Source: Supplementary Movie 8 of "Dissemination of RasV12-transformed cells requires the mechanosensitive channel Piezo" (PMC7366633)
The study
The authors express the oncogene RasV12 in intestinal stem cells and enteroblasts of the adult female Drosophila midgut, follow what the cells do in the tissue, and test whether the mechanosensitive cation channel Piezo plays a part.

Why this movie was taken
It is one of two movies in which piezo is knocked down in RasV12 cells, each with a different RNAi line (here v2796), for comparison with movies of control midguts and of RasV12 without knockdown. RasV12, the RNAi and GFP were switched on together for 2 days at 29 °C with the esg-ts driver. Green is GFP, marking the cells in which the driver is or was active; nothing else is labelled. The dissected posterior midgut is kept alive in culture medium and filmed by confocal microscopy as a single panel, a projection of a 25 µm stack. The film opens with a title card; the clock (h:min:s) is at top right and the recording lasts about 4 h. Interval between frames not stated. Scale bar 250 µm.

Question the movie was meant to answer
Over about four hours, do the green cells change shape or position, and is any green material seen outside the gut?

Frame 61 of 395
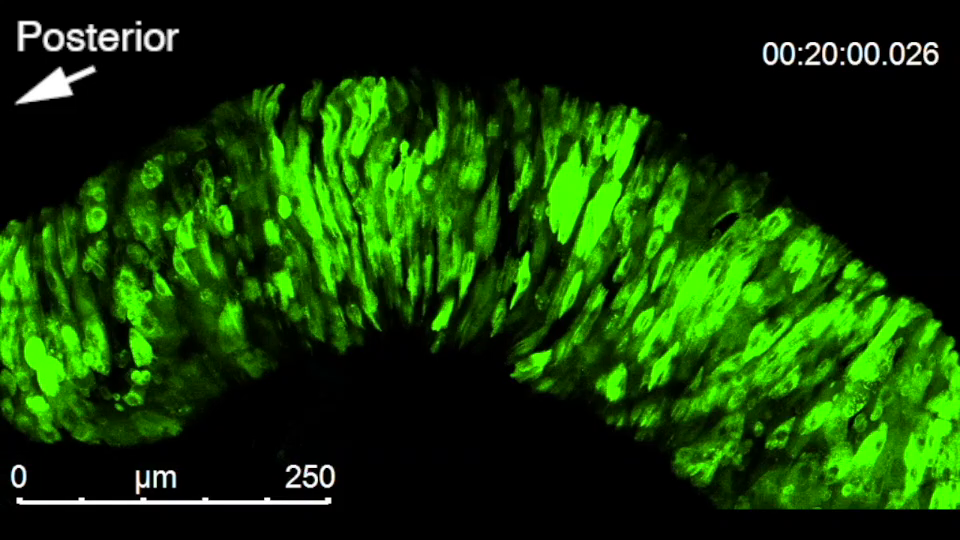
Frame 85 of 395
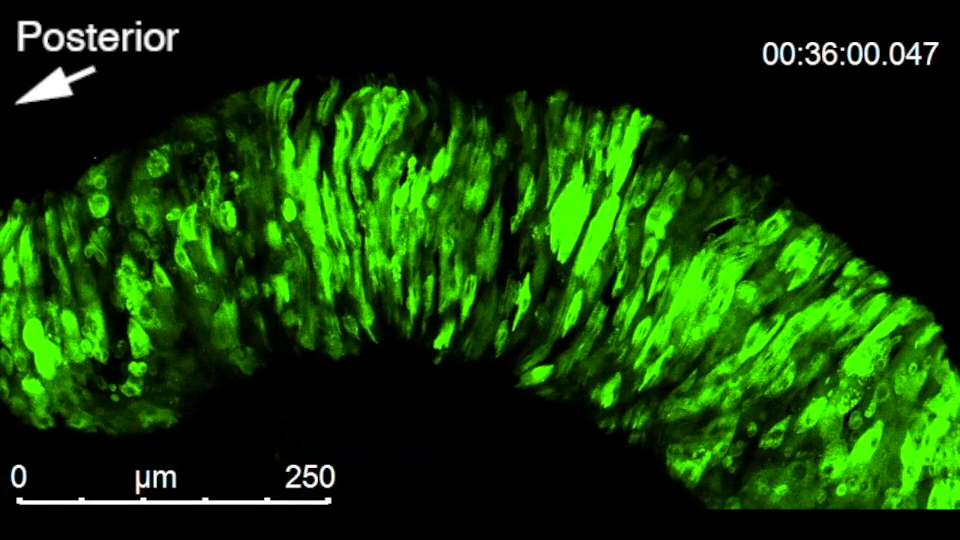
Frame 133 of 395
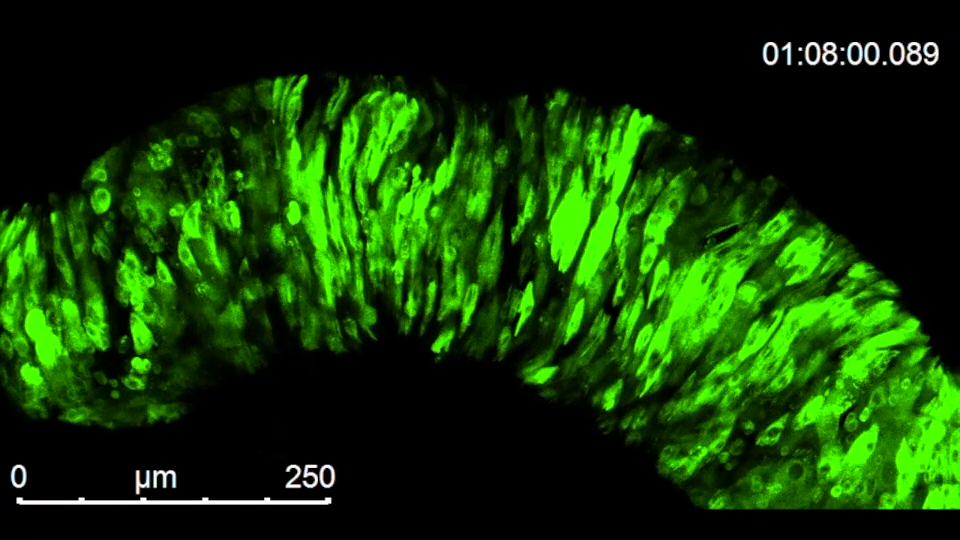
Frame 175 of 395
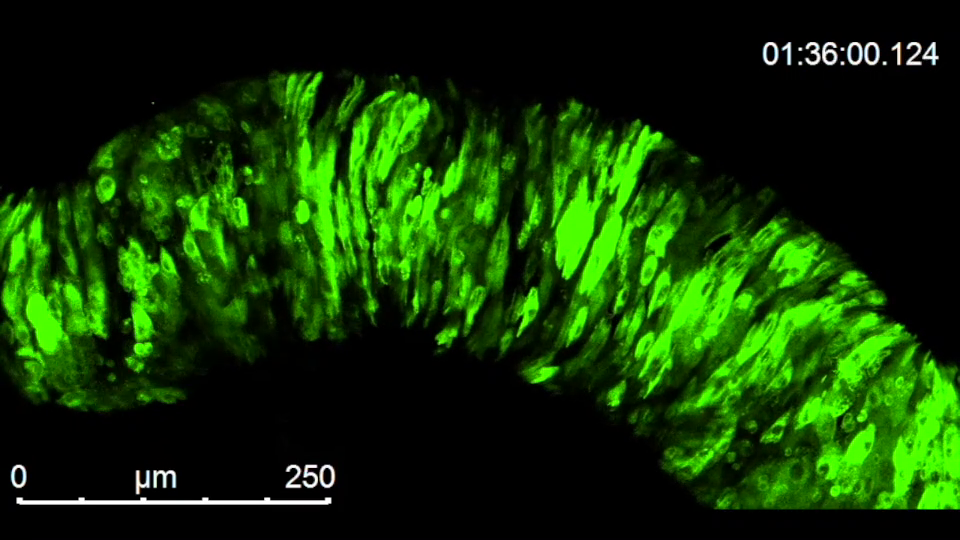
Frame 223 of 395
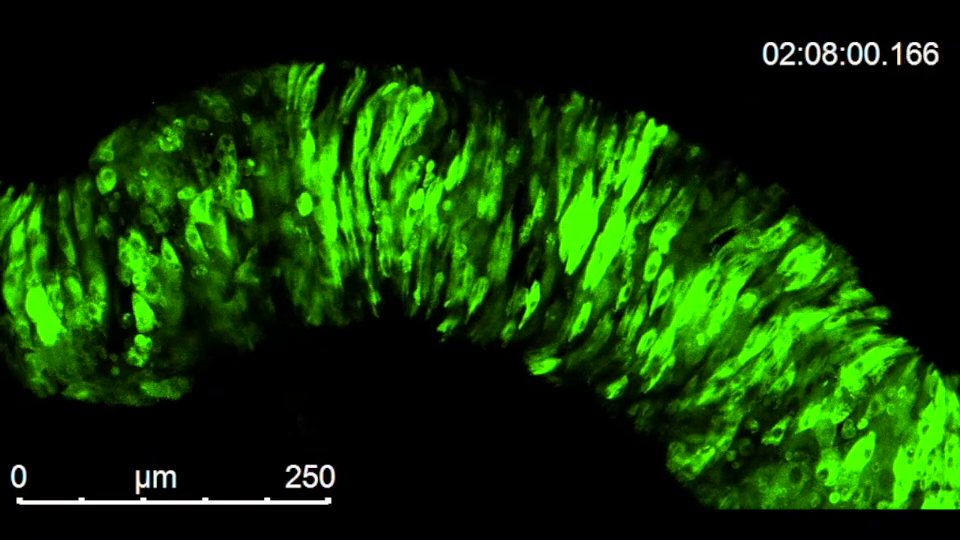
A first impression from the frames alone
A stalked, elongated GFP body draws in and rounds into a stable sphere over more than an hour. Seen: a comma-like bulb on a thin stalk (clear in frames 67-110) becomes shorter, necked and almost round by about frames 198-271. It is then a smooth sphere of about 10 µm to the end, while the ring-shaped cell and large bright cells beside it keep their shapes. Bending of the tube would deform the neighbours too, so it does not explain this. Established: blebs usually cycle in a minute or two and mitotic rounding takes minutes to tens of minutes, so this is slow for either. Inference: it could be a progenitor retracting its process, a dying or extruding cell, or an exit-like shape change that stalls at rounding when Piezo is reduced. It is the clearest cell-autonomous event in the film.

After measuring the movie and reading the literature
A gut cell slowly rounds up and stays round
In a cultured fly gut, one small elongated green body shortens over about two hours into a smooth sphere that neither divides nor leaves, and one body in a normal control gut does much the same, so the rounding cannot be credited to losing Piezo; whether the cell is dying was not tested.

The tests that would name the cause cannot be run: the movie has no death, chromatin or membrane marker and no z-stack. What can be checked is the shape change, and that is real. One small, elongated, bright GFP body in the anterior arm of this RasV12, piezo-RNAi midgut becomes a sphere while its ring-shaped and large bright neighbours keep their shapes. Its aspect ratio falls from 2.24±0.09 at about 1 h to 1.63 at about 2 h, 1.18 at about 2 h 35 min and 1.09 at 4 h. Area falls from 67 to 55 µm2, then rises to 80. It brightens to saturation while the field does not. A 24 s clock skip falls in the steepest part, so a small refocus there cannot be excluded, although neighbours show no jump.

The first reader's stalk does not draw in. A bridge to a dim triangular cell with its own dark nucleus stays well above background to the end. A nearby ring-shaped cell loses its dark centre and becomes a bright sphere, but was round from the start.

Does it depend on Piezo? One control body, with neither RasV12 nor RNAi, also rounds from about 1.8 to 1.15 and stays round, undivided. By the same back-tracking, clear cases are 1 of 8 trackable bodies here, 1 of 9 in control, 0 of 11 in the other piezo-RNAi gut, 0 of 10 in RasV12 and 0 of 2 in Raf. These counts cannot compare rates, but they give no support to a Piezo-specific stall.

What is it? Ordinary division is unlikely, since mitosis lasts 43±11 min and this body rounds for over 80 min and then sits for about 75; arrested mitosis is possible. A rod turned end-on would look narrower than 9.7 µm. A terminal swelling of the triangular cell is weakened by unequal brightness, but the lasting bridge keeps it open. I favour a cell degenerating or detaching in culture, at about 50%. Measurements against this: the control body neither shrinks nor swells and dims instead of brightening; no fragmentation or GFP loss is seen; and an explant study saw no death for 48-72 h in healthy guts in its improved medium, though it found more death in Schneider's medium, the base used here.

The paper does not report this event. Figs. 4-6 and Supplementary Fig. 2 contain no such time course; the nearest result is fixed RasV12 cells shedding into the lumen. The remaining novelty is one live time course, of limited interest.

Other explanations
1. Mitotic rounding with arrest, about 20%. For: loss of internal dark areas in this body and the ring cell fits nuclear envelope breakdown; RasV12 cells proliferate. Against: stem cell mitosis lasts 43±11 min, range 30-60 (PMC6277200), whereas this rounding takes over 80 min and the sphere lasts about 75 min with no cleavage. The control rounding, about 50 min, fits in duration but also never divides. Needs a chromatin marker.
2. Terminal swelling (bleb, retraction bulb) of the triangular cell, or a large vesicle forming, about 15%. For: the bridge persists to the end; the control body also has a thin process early; released vesicles reach over 20 µm in Fig. 4c. Against: mean vesicle 3.1 µm; brightness unequal to the triangular cell; internal structure early. Needs a membrane marker or photobleaching.
3. Rotation or passage through focus, about 10%. For: one projected channel; the clock skip falls in the steepest part. Against: a 14 x 6 µm rod end-on would stay about 6 µm wide, but the final minor axis is 9.7 µm; neighbours steady. A flattened disc is not excluded. Needs the z-stack.
4. Dissemination stalled by Piezo loss, about 3%. Against: a similar rounding in a control gut (1 body); 0 of 11 clear in the other piezo RNAi movie; no approach to the surface.
5. Saturation bloom as sole cause, about 2%. Against: shape changes before saturation.

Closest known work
Nearest opened: PMC7366633 (source): RasV12 cells detaching and delaminating into the lumen, fixed tissue. Left as new: only a live shape time course of one body in one gut, plus one control body.
PMC6277200 (opened in passages): live stem cell mitosis 43±11 min; enterocyte extrusion, apical nuclear travel 64±18 min. Different: dividing stem cells and enterocytes; no lasting sphere in the passages read.
PMC9578704 (opened in passages): explant cell death depends on medium; little death for 48-72 h in the improved medium. Different: dye uptake over days, no single-cell shape kinetics in the passages read.
PMC7846589 and PMC10329692 (abstracts only): enteroblast caspase roles; shrinkage, process retraction and nuclear condensation in dying neuronal cells.

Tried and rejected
First segmentation leaked into neighbours, replaced; frames before 100 and frame 320 remain unreliable. Near-duplicate frames handled by sampling one per time point. Back-tracking of round end-state bodies finds this event as a positive control (2.59 to 1.13); the other main-movie hit (266,162) is faint and was judged a tracking shift. In Movie 2, three of four hits, (606,177), (218,241) and (60,362), involve merging cells or track switches and were set aside; (851,324) was kept and remeasured. In Movie 7, (213,338) is faint and (721,300) is a stable pair. One run lost its text and was repeated. Tested and not supported: that the stalk retracts, and that the control event shows the same shrinking, swelling and brightening.

